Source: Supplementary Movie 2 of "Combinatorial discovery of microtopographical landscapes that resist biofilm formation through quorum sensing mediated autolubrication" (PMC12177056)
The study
The authors screened 2,176 micropillar patterns ("TopoUnits") embossed into polymer for how bacteria attach to them, then tracked single cells on selected patterns and on flat surfaces.

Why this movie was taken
It is one of three tracking movies, two on different patterns and one on a flat surface. It shows Pseudomonas aeruginosa PAO1 on polystyrene TopoUnit 697 about 2 min after the bacteria were added, in static culture at 37 °C; the surface was pre-conditioned with growth medium containing 10% human serum. Imaging is differential interference contrast (grey), not fluorescence. Each image was divided by the median of the series to remove the topography; yellow outlines mark where the features (pillars 10 µm high) lie. Coloured lines are computed cell tracks; in the related figure line colour indicates speed, probably also here. The printed clock runs from 00:00:00 to 00:00:19. The methods state 1,000 frames at 20 ms (20 s); this file has 481. Scale bar 20 µm.

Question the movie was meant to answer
How do individual bacteria move, and where are they found relative to the features, shortly after reaching this surface?

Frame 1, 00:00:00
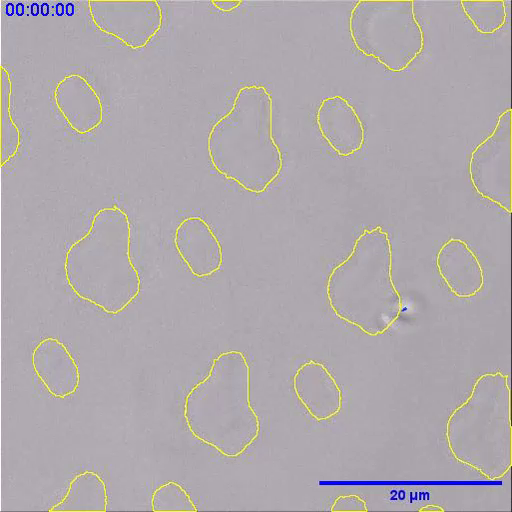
Pseudomonas aeruginosa PAO1 is a rod one to a few micrometres long, driven by a single polar flagellum. From other work, it swims at tens of micrometres per second, reversing when the motor switches direction. Hydrodynamic forces and collisions tend to hold swimmers near walls, and type IV pili can then help them attach. Here 10 µm pillars, large pear-shaped ones alternating with small ovals, divide the floor into open lanes several cell lengths wide. Serum proteins have probably coated the polystyrene, so cells would meet a protein film rather than bare polymer. The experiment asks whether, minutes after arrival, cells cross these lanes freely or linger at pillar walls, before any biofilm exists.

At the start, the population in view is sparse and still in the encounter phase: one clear cell-like signal sits against the lower flank of a large pillar, with a very short track just outside the wall. The contrast spans the pillar edge, so it could be one cell distorted by the wall or two close together. One frame cannot tell swimming from attachment. The empty lanes do not prove a bare surface, because dividing by the median would also erase cells that stayed still throughout.

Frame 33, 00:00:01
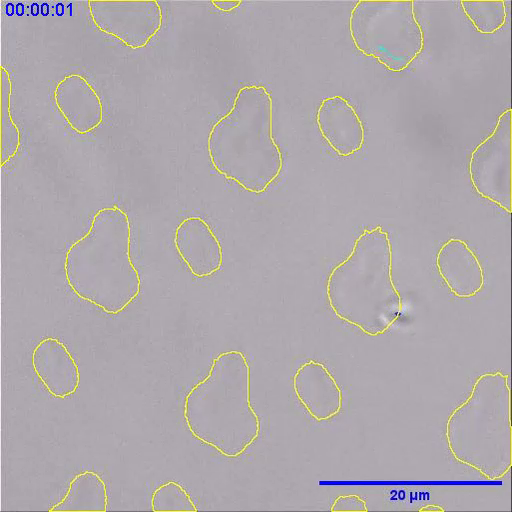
Two behaviours now coexist: one cell lingers at a pillar wall while another, probably a bacterium well out of focus, crosses the field. The wall cell shifts by less than about 1 µm in a second, from just outside the large pillar's flank onto its edge, while its contrast changes shape. This suggests a cell jiggling, pivoting or changing depth, held by the wall or by a loose, perhaps single-pole attachment; flagellar and pilus contributions cannot be separated here. Its survival after median division means it does not keep this exact pose for most of the movie.

Late in the interval a broad dark patch passes the uppermost large pillar and runs on diagonally into the open lane toward the neighbouring edge pillar, covering roughly 15 µm in a third of a second. Some 40-50 µm/s fits flagellar swimming, although so blurred an object could also be carried by moving fluid. A roughly 3 µm track inside the uppermost pillar's outline is drawn before the patch arrives and does not follow it across the lane, so it more likely traces light bent by the pillar than a cell on its top.

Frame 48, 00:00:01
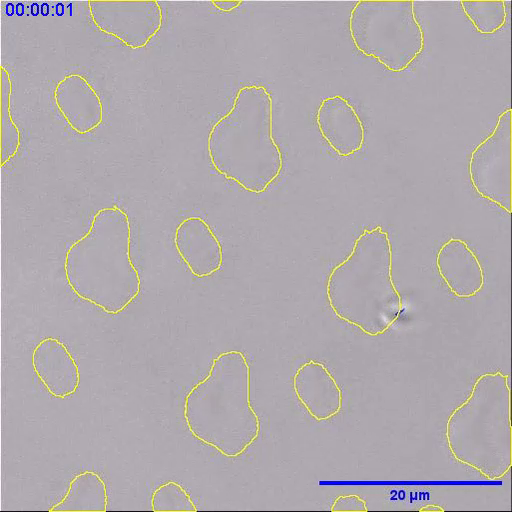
The wall-associated cell stays put while its neighbours come and go, so for now its contact with the pillar outlasts a passing visitor's. Its track grows only to about 1 µm, back and forth across the pillar's lower flank, with no net travel along the wall, and its contrast keeps roughly the same two-sided form. A freely swimming PAO1 cell would cover several body lengths in this half second or so. The cell is therefore probably held, by one pole or by hydrodynamic trapping against the wall, and wobbles under Brownian motion or flagellar thrust. The frames cannot show which, or whether pili are engaged.

The dark patch that crossed the lane reaches the edge pillar within about 0.2 s and leaves the field without pausing, while the track in the uppermost pillar fades with no cell left there. A fainter broad band then passes the lanes near the held cell's pillar and clears. Neither comes into focus, so both objects probably stay well away from the focal plane.

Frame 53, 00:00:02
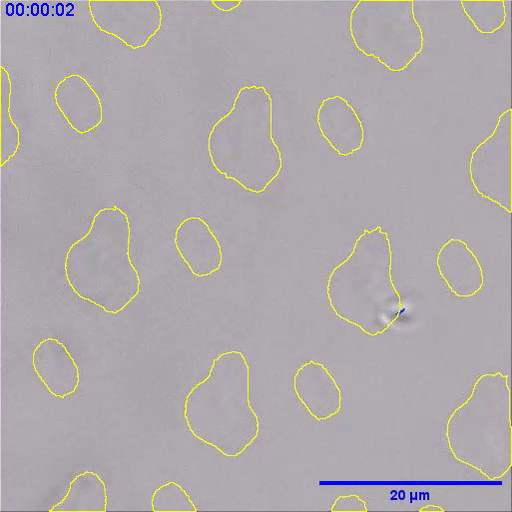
The wall-associated cell remains held at the same spot on the large pillar's lower flank. Over these roughly 0.2 s its track gains no appreciable length, and its two-sided contrast barely changes. A PAO1 cell swimming freely at tens of micrometres per second would have moved several micrometres in that time, so continued confinement is the simplest reading. The interval is too short to distinguish a cell anchored by one pole from one pressed against the wall by its own swimming. It also says nothing about irreversible attachment, which in other work takes much longer than seconds.

No other cell comes into focus or gains a track. Weak, broad shading builds up in the lanes on the opposite side of the field, with a slightly darker patch at the lowest large pillar there by the end. Another swimmer may be passing out of focus, but the signal is too faint to establish an arrival.

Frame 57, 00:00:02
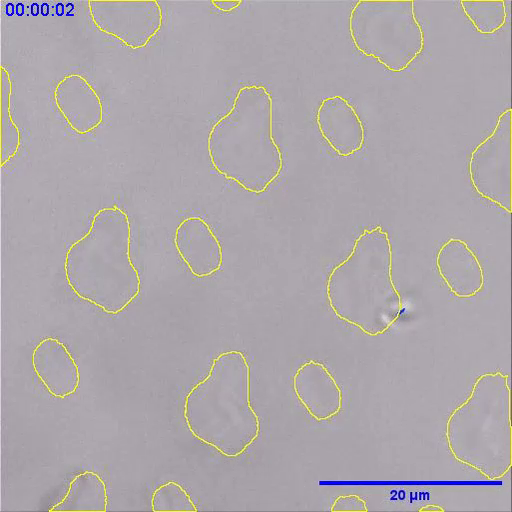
The wall-associated cell is still held on the large pillar's lower flank: over roughly 0.16 s it keeps its position and two-sided contrast, and its track gains no clear length. This adds a little time to the contact but does not help separate a pole anchor from hydrodynamic trapping.

The more informative change is on the opposite side of the field, where the shading noted earlier sweeps down through the lanes as a broad dark band. It leaves the upper lanes, passes the large pillar there and darkens around the lower ones, and the dark patch at the lowest large pillar strengthens with it and extends just outside the flank. One or more deeply defocused cells passing at another depth would do this within a few frames. No rod shape or track appears, so neither arrival nor attachment is established. Faint streaks inside other pillars could be light from such cells bent by the pillars, so they cannot be counted as cells.

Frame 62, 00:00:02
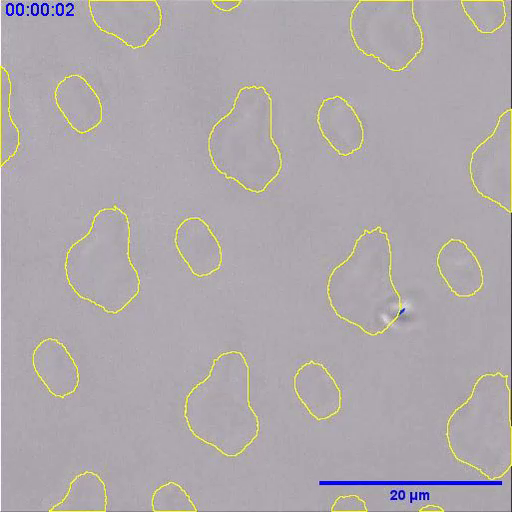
The deeply defocused visitors pass on without settling: the dark patch beside the lowest large pillar weakens over about 0.1 s and is gone by the end, with no rod shape or track ever appearing. The last of the broad shading moves off toward the lower end of the field, roughly along the diagonal that the first dark patch took, and the faint streaks inside the neighbouring large pillar fade over the same frames. This fits out-of-focus cells disturbing the light over a wide area and supports not counting those streaks as cells.

The wall-associated cell keeps its position and two-sided contrast for these further 0.2 s, so it outlasts this visitor too. So far, then, one cell lingers at a wall while others apparently pass by. With a single such cell, this does not show that pillar walls retain bacteria in general.

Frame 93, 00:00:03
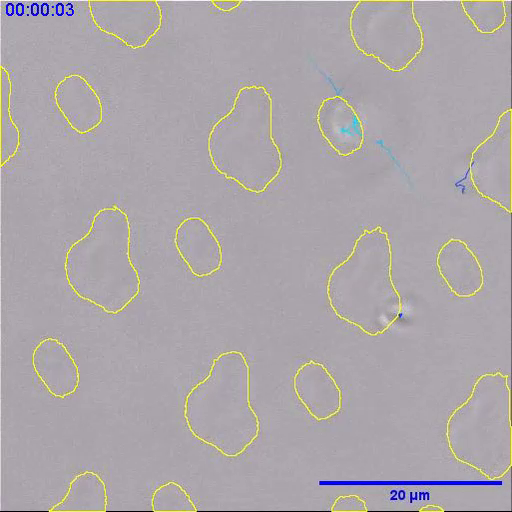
A bacterium moves steadily down a lane to a small oval pillar, the clearest directed motion so far. Over about 0.7 s its defocused bright signal travels some 12 µm, close to 20 µm/s, then lies within the oval outline. That is far too fast for twitching and fits flagellar swimming. Its path is nearly straight and runs along the same diagonal as the earlier shading, however, so fluid motion may help carry it. The cell is probably passing over or beside the pillar; the zigzag track there is probably the pillar's optics distorting its apparent position, not real reversals.

Track lines run ahead of the cells, here by about 0.4 s, appearing in the oval before the signal does. The segment beyond the oval, roughly in line with the approach, may therefore be this cell's coming exit. The crooked track beside the neighbouring large pillar has no clear cell yet.

The wall-associated cell stays held, its marked position shifting by about 0.4 µm along the flank.

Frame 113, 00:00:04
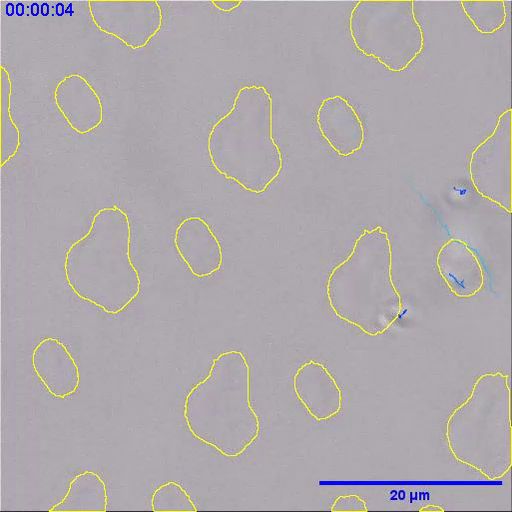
The moving cell leaves the first oval pillar and runs almost straight across the open lane to the next one, so its visit did not lead to attachment. Its defocused bright and dark signal covers roughly 14 µm in about 0.7 s, near 20 µm/s, the same speed as on its approach. Flagellar swimming would do this, though the unchanged heading still leaves room for help from a current. It follows the segment suspected of being its exit, which supports the idea that tracks run ahead of cells. The track now curving along the second oval's flank may therefore be its coming path around that pillar.

Beside the large pillar near that lane, a new cell comes into focus within a fraction of a second, then jiggles within about 1 µm, a little over 1 µm from the outlined wall. Its rounded profile could mean a rod standing on one pole: pole-attached cells look small and circular and wobble in this kind of imaging (PMC6759568). It could also be slightly out of focus, so adhesion is unproven.

Weak contrast and a short track inside the second oval could be another cell or the passing cell's refracted light. The original wall-associated cell remains held.

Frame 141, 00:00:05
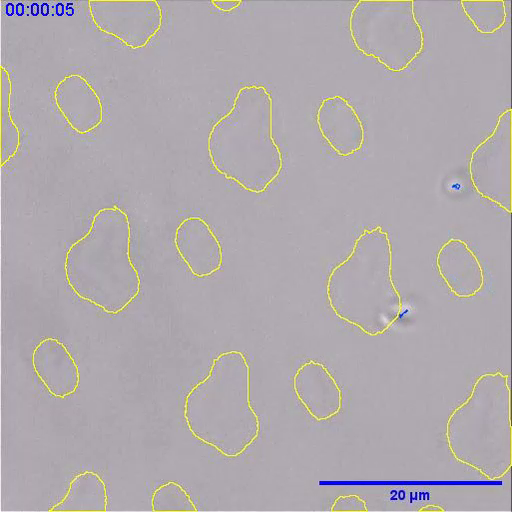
The moving cell passes the second oval pillar without being captured. Its broad, defocused signal slides along the pillar's outer flank and out beyond it, covering roughly 8 µm in about 0.4 s, then leaves the field. At close to 20 µm/s it has not measurably slowed, so a brief pass near a wall did not hold it. It followed the curved track noted earlier. The short track inside the oval fades with no cell left behind, so it was more likely the passing cell's refracted light than a second bacterium. Broad, faint bands then sweep the lanes on the other side of the field, too diffuse to count as cells.

The newer cell beside the large pillar stays for this further second, still rounded, while its marked position creeps from a little over 1 µm to nearly 2 µm from the wall and its jiggling tightens. Free diffusion would probably carry it farther, so one-pole tethering, perhaps to the floor, becomes somewhat more likely than trapping by the wall. The original wall cell stays held while its contrast flickers, consistent with wobbling.

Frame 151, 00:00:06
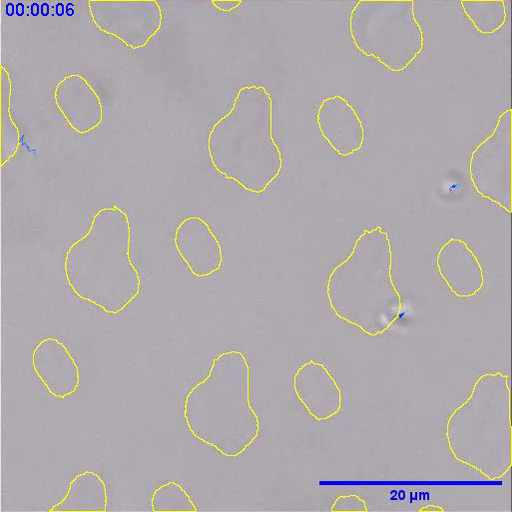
The two lingering cells remain held through this further third of a second or so, while at least one deeply defocused object passes at another depth. The cell beside the large pillar shifts only about a third of a micrometre and still has a rounded profile. This adds modest support for a pole tether, though adhesion remains unproven. The original wall cell also keeps its place and two-sided contrast; its shorter track suggests little net displacement, not a change in attachment.

Faint shading crosses the lower lanes and fades within a few frames, then a weak dark patch appears beside the upper oval pillar on the opposite side from the held cells. These are probably defocused bacteria, swimming or carried by the fluid, but cannot be linked into one path. A jagged track of 2-3 µm also builds outward from the neighbouring edge pillar's wall, with no clear cell on it. Since tracks have run ahead of cells, it may mark a bacterium about to appear there, not an arrival already made.

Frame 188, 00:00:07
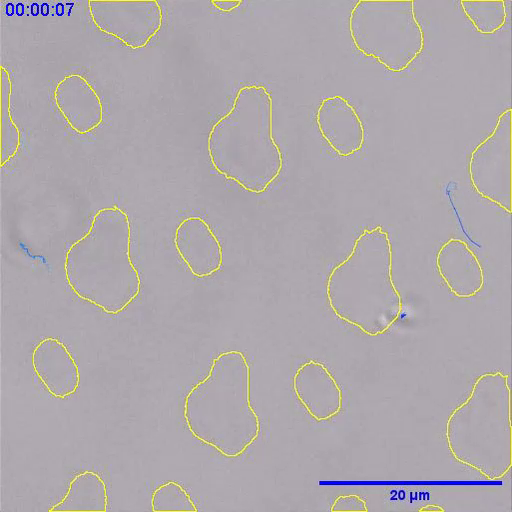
The newer cell beside the large pillar has let go and swum away, so its stay of about 3.5 s was reversible. It kept jiggling and edged slightly farther from the wall, then left in a curve toward the neighbouring oval pillar. It passed the oval's flank about 0.1 s after setting off and ran on toward the edge of the field. At roughly 50-60 µm/s, this matches flagellar runs of PAO1-type cells in liquid (59 µm/s; PMC6759568), not twitching. A weak one-pole tether that broke would fit, but so would a cell that hovered upright and then reoriented. Its departure again follows a track drawn in advance.

Near the opposite edge, a broad ring of shading enters the lane beside the edge pillar, probably a bacterium well out of focus. The jagged track noted there lay on this ring's margin, so it did announce an object, though not the cell's true path; a second jagged track now marks the ring's leading margin. Between these events, a dark patch crosses almost the whole field in about 0.6 s, at around 50 µm/s, along the diagonal shared by earlier shading. So common a heading suggests a current above the surface that carries cells. The original wall cell remains held.

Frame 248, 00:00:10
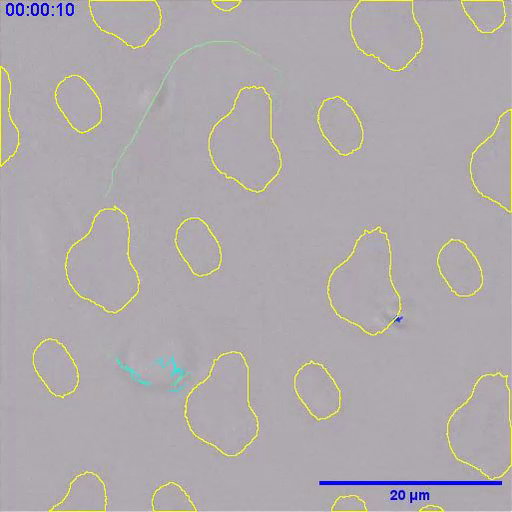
One bacterium now swims unmistakably under its own power, while a slower, deeply defocused one crosses a pillar's footprint; neither settles. The fast cell first shows as a blurred signal near the held cell's pillar, passes a small oval, sharpens beside the narrow tip of the upper large pillar and arcs a few micrometres clear of it into the next lane. From the tip onward it covers nearly 20 µm in half a second, close to 40 µm/s, and it approached at a similar speed. It heads against and then across the diagonal that the defocused shading follows, so a current cannot explain it; the flagellum drives it. Its signal rounds the bend smoothly, so the kinked track beside the pillar is probably optical, not a reversal.

The ring-shaped halo drifts past the large pillar and emerges beyond its broad end, at about 8 µm/s net along the shared diagonal. That cell is probably above the pillar tops and may be carried. Jagged tracks follow the halo's margin, so their shape is not the cell's path.

The wall cell slides about 0.6 µm farther along the flank and its contrast falls to about half its starting level. It may have changed tilt or depth, or reached its commonest pose, which median division would partly erase.

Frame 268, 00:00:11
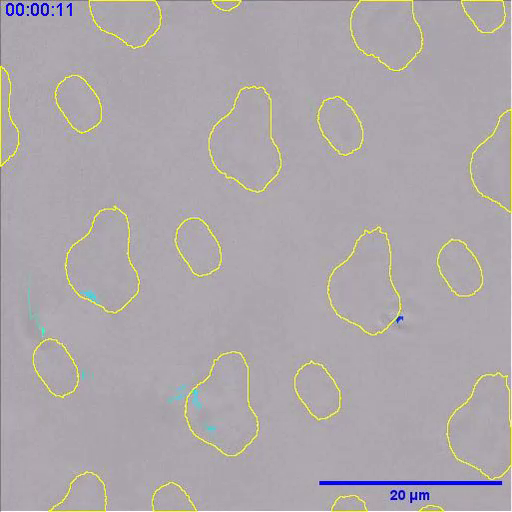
The fast swimmer skirts the next large pillar without settling while two deeply defocused bacteria move slowly onto pillars. The fast cell runs down the lane to that pillar's narrow tip and blurs there; a weak ring then continues along the outer flank for about 6 µm in 0.17 s before fading. If that ring is the same cell, as its matching speed of nearly 40 µm/s suggests, it changed depth while passing the wall and did not slow.

The ring-shaped halo creeps only a couple of micrometres to the lower large pillar's flank and fades there. Faint contrast and short tracks then appear inside the outline, so this cell may be passing above the pillar, though refraction could mimic this. Meanwhile another broad halo enters near the edge and moves several micrometres toward an oval at under 10 µm/s, its dark margin becoming more compact. Neither slow cell shows a resolved rod or attachment. The track at the broad end of the neighbouring large pillar has no clear cell.

The original wall cell remains held, still weakly contrasted.

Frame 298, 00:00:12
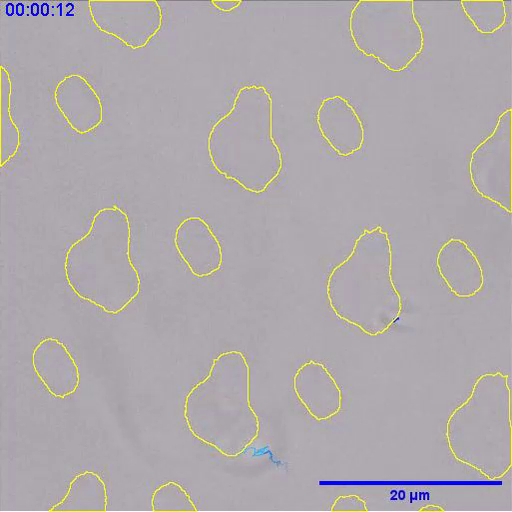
The two slow, defocused bacteria move on from their pillars, so neither visit led to capture. The cell crossing the lower large pillar works through its broad end, and its bright and dark contrast then emerges past the lower flank into the lane. It covers roughly 5-6 µm in about 1.2 s, some 5 µm/s in projection, too directed for free diffusion. It also moves along the diagonal shared by the faster shading, so a slow current just above the pillar tops may be carrying it; slow or steep swimming remains possible. Its continuity across the outline makes refraction alone less likely. Its jagged track now extends beyond the signal and may mark where it goes next.

The cell nearing the edge oval probably passes at another depth: its dark margin fades there, then a broad arc appears on the far side and sweeps down the lane. Overlapping halos make that link uncertain.

The original wall cell stays held, but its contrast inside the outline turns from bright to dark while its position barely shifts, suggesting a change of tilt or depth. The track at the neighbouring large pillar fades with no cell seen.

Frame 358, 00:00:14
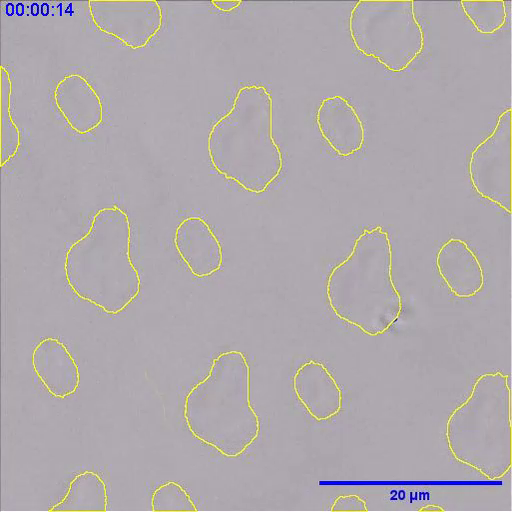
The original wall cell is now the only bacterium plainly in view, and it has become quieter at its contact point after about 14 s. Its marked position shifts by less than about half a micrometre, and its contrast stays steady at about half the starting level for most of the interval, then strengthens modestly near the end, with bright lobes returning beside the dark ones. The small late change fits a cell still rocking slightly around a small contact, whether tethered by one pole or pressed against the wall. Reduced flicker is also what median division would give for a cell near its commonest pose, so firmer attachment cannot be inferred.

The slow, defocused bacterium moves away from the lower large pillar along its advance track, covering about 7 µm in 1.2 s, near 6 µm/s and on its earlier heading, then leaves at the lower edge of the field. The arc-shaped halo clears sooner, so neither cell is seen to attach. A faint, smooth track of about 5 µm now lies in the lane beside that pillar without a visible cell. It may anticipate a swimmer, but earlier tracks have also proved empty.

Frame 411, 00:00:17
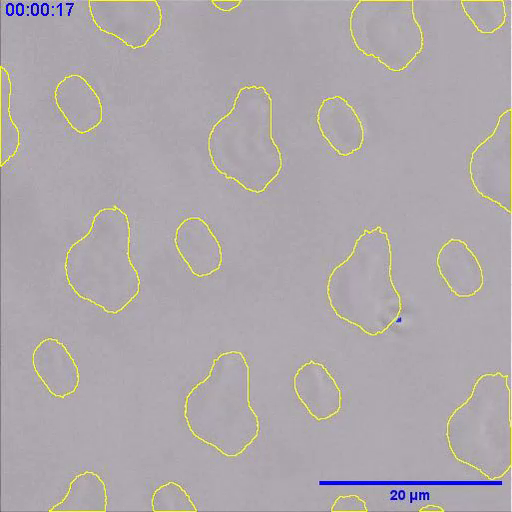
A new bacterium swims down the lane beside the lower large pillar and is not captured. It comes into view as a round, defocused ring beside the broad end of the neighbouring large pillar, narrows as it joins the faint track noted last time, so that track did anticipate a real cell, and follows it past the pillar's flank at 1-2 µm. It then runs by the small oval below and leaves the field. It covers about 17 µm in under 0.4 s, near 45 µm/s, so this is fast flagellar swimming, and the narrowing signal suggests it came down toward the focal plane. The curve shows no clear reversal or pause near the wall.

The original wall cell remains held after about 17 s, its marked position shifting only about 0.3 µm. Its contrast fluctuates slightly around half the starting level, consistent with continued small rocking or changes in depth. Weak streaks inside several pillars and broad lane shading probably come from defocused cells, but cannot be counted as cells.

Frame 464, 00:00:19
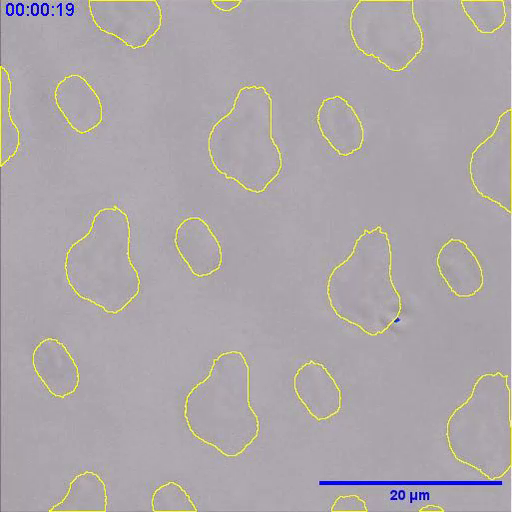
The original wall cell remains held for two more seconds, bringing its stay at the large pillar's lower flank to about 19 s, against about 3.5 s for the other lingering cell. Its marked position drifts only about a quarter of a micrometre, and the bright and dark lobes across the pillar edge vary modestly, so it is probably still rocking. It did slide about 1.2 µm along the flank during the first 10 s, but has stayed near one place since. Earlier notes gave hydrodynamic trapping and tethering equal weight, but a swimmer held only by hydrodynamics would usually run along the wall. Staying this long makes a local anchor, perhaps one pole or the flagellum, more likely, although a cell wedged where wall meets floor would look similar. Irreversible attachment is not shown.

No other bacterium comes into focus or gains a track. Faint, broad dark patches cross the field at least twice along the shared diagonal, passing over the lanes by the held cell's pillar, probably deeply defocused bacteria moving with the fluid. Encounters near the focal plane are evidently sparse, and one retained cell cannot establish a general preference for pillar walls.

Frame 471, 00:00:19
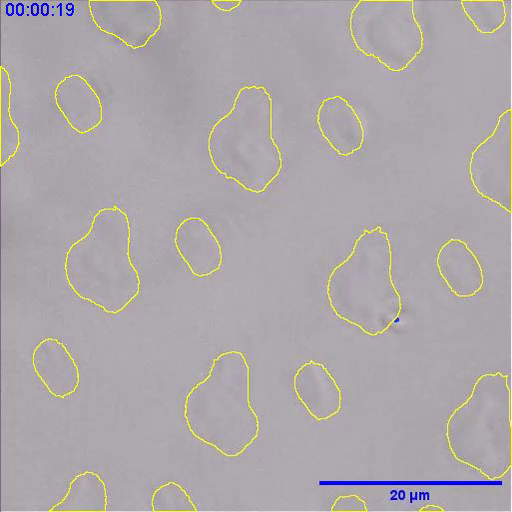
The wall-associated cell is still held at the large pillar's lower flank. Over roughly 0.3 s its marked position does not measurably change and its contrast across the pillar edge varies only slightly, which fits the local anchor suggested earlier but adds little evidence for it.

Elsewhere, one or more bacteria probably swim well above or below the focal plane. Broad, faint shading builds in the upper lanes on the far side of the field from the held cell, and a weak dark patch develops beside the small oval there, mostly in the second half of the interval. No rod comes into focus and no track forms, so this is not an arrival.

Streaks also return inside several widely separated pillars. Defocused swimmers could bend light there, but a slight focus or stage shift would also leave such residues after median division, so they still cannot be counted as cells.

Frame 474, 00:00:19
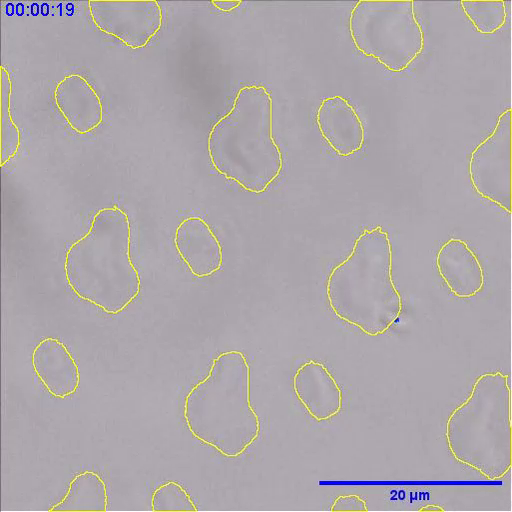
At least one bacterium is probably moving above or below the focal plane toward the upper large pillar across the lane from the held cell. Over roughly 0.12 s the broad dark shading darkens and shifts about 3 µm, from the lane near the small oval to beside the large pillar's narrow tip. If one cell causes this, its apparent speed is a few tens of micrometres per second. That fits flagellar swimming, but it again follows the diagonal of earlier shading, so it may be carried, and so diffuse a signal could also change shape as the cell changes depth. No rod or track appears, so contact is not shown. A second dark patch strengthens at the field's edge, perhaps another cell.

The streak inside the large pillar darkens as the shading nears, which favours light bent from a passing cell. Fainter changes in distant ovals mean a slight focus shift is still possible.

The wall-associated cell stays held, with no measurable displacement.

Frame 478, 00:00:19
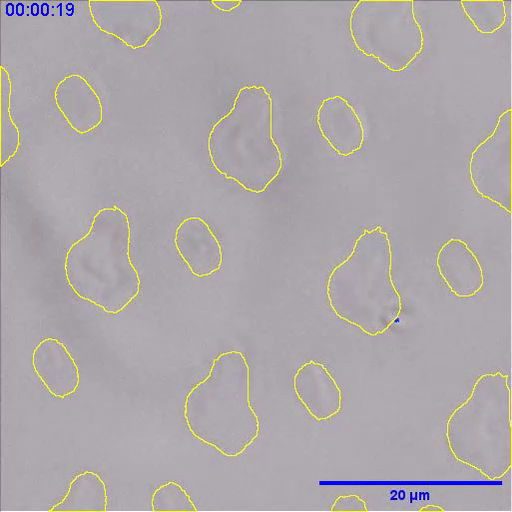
The defocused cell near the upper large pillar passes it without being seen to settle, while a second one moves inward from the field's edge toward the neighbouring large pillar. Over about 0.16 s the shading beside the upper pillar's narrow tip fades as darkening appears along its far flank and then past its broad end. The sequence and heading fit one cell crossing over the pillar at another depth, although the outline hides part of the path.

The edge patch, only a possible cell before, spreads into a diagonal band and advances several micrometres on the same heading, at a few tens of micrometres per second. Two objects moving in parallel fit a shared current at least as well as independent swimming. As the band approaches, the streak inside the nearby pillar sharpens, while the upper pillar's streak weakens after its visitor leaves. These opposite changes favour light refracted from passing cells over a uniform focus shift.

The wall-associated cell does not measurably move, but its bright lobe weakens, consistent with continued rocking at its anchor.

